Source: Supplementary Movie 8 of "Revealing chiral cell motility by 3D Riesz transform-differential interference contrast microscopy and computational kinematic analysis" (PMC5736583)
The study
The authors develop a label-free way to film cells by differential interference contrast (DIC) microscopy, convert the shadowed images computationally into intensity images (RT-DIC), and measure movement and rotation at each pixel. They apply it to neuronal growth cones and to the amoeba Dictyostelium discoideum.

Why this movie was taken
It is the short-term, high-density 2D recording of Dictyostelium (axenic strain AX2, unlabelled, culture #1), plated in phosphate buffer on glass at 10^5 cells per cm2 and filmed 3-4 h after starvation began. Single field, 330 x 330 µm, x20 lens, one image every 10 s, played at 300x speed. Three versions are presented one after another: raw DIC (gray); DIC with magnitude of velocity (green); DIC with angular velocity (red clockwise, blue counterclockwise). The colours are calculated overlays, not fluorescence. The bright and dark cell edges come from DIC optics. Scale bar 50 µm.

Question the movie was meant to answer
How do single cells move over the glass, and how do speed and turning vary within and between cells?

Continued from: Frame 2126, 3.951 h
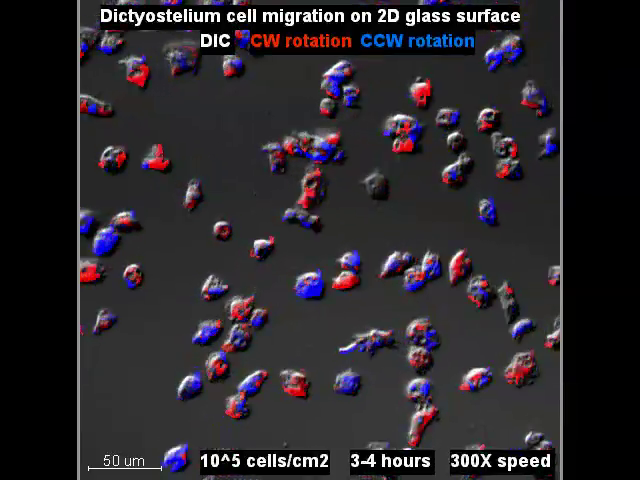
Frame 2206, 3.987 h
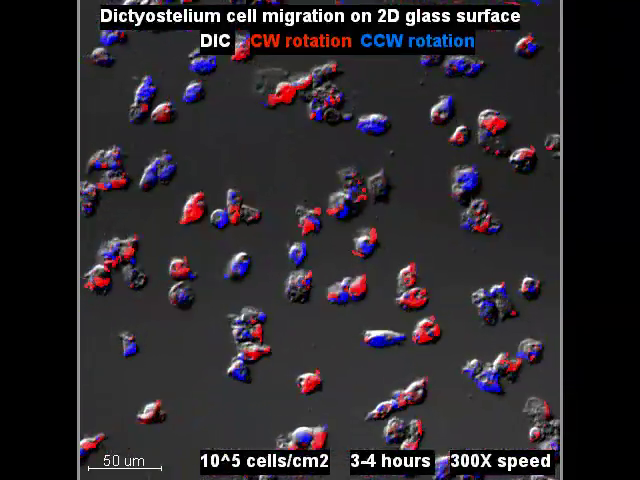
The amoebae break up their largest upper-centre file while two low-motility cells stay put. The file first curves into an arch, then parts, and its members scatter within a few minutes by the threefold time correction. Crowds at upper right and left also gather and loosen, so contact remains easy to make but not durable. Rotation stays mixed throughout.

The lower-centre cell that returned to the thin rod, if I follow it correctly, gathers itself around the rod and becomes compact. It then stretches almost in place into a smooth spindle about 28 µm long. This shows a cell repolarising its shape without much travel; the rod, probably debris, says nothing about whether its rear was stuck.

The faint, flattened cell right of centre persists about six minutes with little rotation, fitting broad adhesion. The small round cell also barely moves and loses most of its rotation; neighbours then crowd up to it without visibly restarting it. Near the top cluster, a very faint angular sheet appears, perhaps an extremely thin cell or membrane left behind.

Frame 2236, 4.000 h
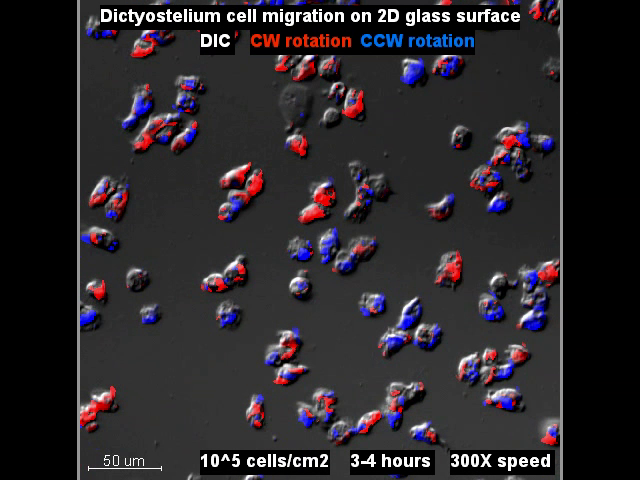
The amoebae end the hour as a mobile, loosely cohesive crowd with no stable streams. At right, a group splits: some cells crawl up into a new cluster, while a lower one travels about 28 µm down, roughly 17 µm per minute after the time correction, changing from mainly counterclockwise to clockwise. Another member narrows into a crescent as it separates. In the lower centre, small groups link into a curved chain with mixed rotation, again suggesting weak contact or local cues rather than shared steering.

As neighbours move off the faint sheet in the upper centre, it emerges as a rounded, granular body about 25-30 µm across. This favours a very flat, broadly adherent cell over membrane left behind. It barely rotates, though its low contrast may hide motion. The flattened cell right of centre also stays put beside moving neighbours. Probably adhesion and pseudopod polarity differ between individuals, giving this coexistence of stalled and fast cells.

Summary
The starving amoebae crawl singly, continually making and losing contacts. From other work, Ras/PI3K-guided branched actin extends pseudopods, myosin II retracts the rear, and weak adhesions let bodies slide and pivot; none of these molecules is visible here. The movie plays one hour three times, so labels from 3.0, about 3.33 and about 3.67 h each restart it, and elapsed time within a version is about three times the label difference.

The DIC version (3.000-3.251 h) shows clumps dispersing and re-forming. The velocity version (3.376-3.626 h) shows patchy speed within and between cells. The rotation version (3.738-4.000 h) shows both turning senses side by side, even within one cell. Touching files reached about 130 µm near 3.81 h and 120 µm at 3.913 h on the labels (probably near 3.43 and 3.74 h of starvation), and a broken line of cells about 200 µm long formed near 3.88 h (about 3.63 h), but all broke within minutes. At 4.000 h cells remain loosely grouped, without stable streams.

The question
Largely answered for isolated cells. Over two-minute stretches, cells that stayed separate advanced at a median of about 5 µm per minute (middle half 1.4-10, fastest about 18); about 30% barely moved and a quarter exceeded 10. Starved cells in another study averaged about 10 µm per minute [PMC2668753]. Contact matters little: large groups gave only about 10% less velocity signal than single cells, which were the most variable. Among moving cells, heading persists: it is nearly kept over 20 s and still clearly related after two minutes. Whole-cell rotation instead loses its sign within 20 s, so it reports brief swings and not a lasting turn, although it does agree with turns of the path. Faster isolated cells also rotate more (rank correlation about 0.5 between the matched versions). Clockwise and counterclockwise areas are nearly equal (49 and 51%), and neighbours more than one cell diameter apart turn independently. The maps lack numerical scales, crowding breaks tracks, and sampling every 20 s cannot resolve left-right alternation. Faint or overlapping cells may be mismeasured.

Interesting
1. Some cells stay put for much of the hour while neighbours crawl past. A small round cell left of centre crawls into place near 3.82 h and holds it to about 3.98 h, roughly 30 minutes; contact does not restart it. One spot right of the upper centre is occupied from about 3.76 h to the end, some 43 minutes, apparently by one cell that is smooth and round, then pear-shaped, then flattened, although crowding hides it at times. Such long stays without division argue against mitotic rounding, and changing shape and earlier movement argue against death; low polarity or strong adhesion could explain them. I am confident of the immobility, less so of the second cell's identity, and the cause is unknown. Test with actin and Ras reporters, interference reflection for contact area, and a viability dye.

2. End-to-end files form and break without shared turning. They may reflect contact following, known from a non-chemotactic mutant and from wild-type aggregation streams [PMC7213982], weak adhesion or early local cAMP signalling. I am confident they are short-lived, but not that they exceed chance. Compare them with randomised tracks, cAMP-signalling and adhesion mutants, and a cAMP reporter.

3. Rotation can separate from travel: a central cell's margin reverses rotation almost in place (3.864 h), while other cells advance as their rotation flips. Edge ruffling, alternating pseudopods or cytoplasmic flow could do this; tracking noise is possible. I am moderately sure. Test with LifeAct, organelle tracking and immobile controls.

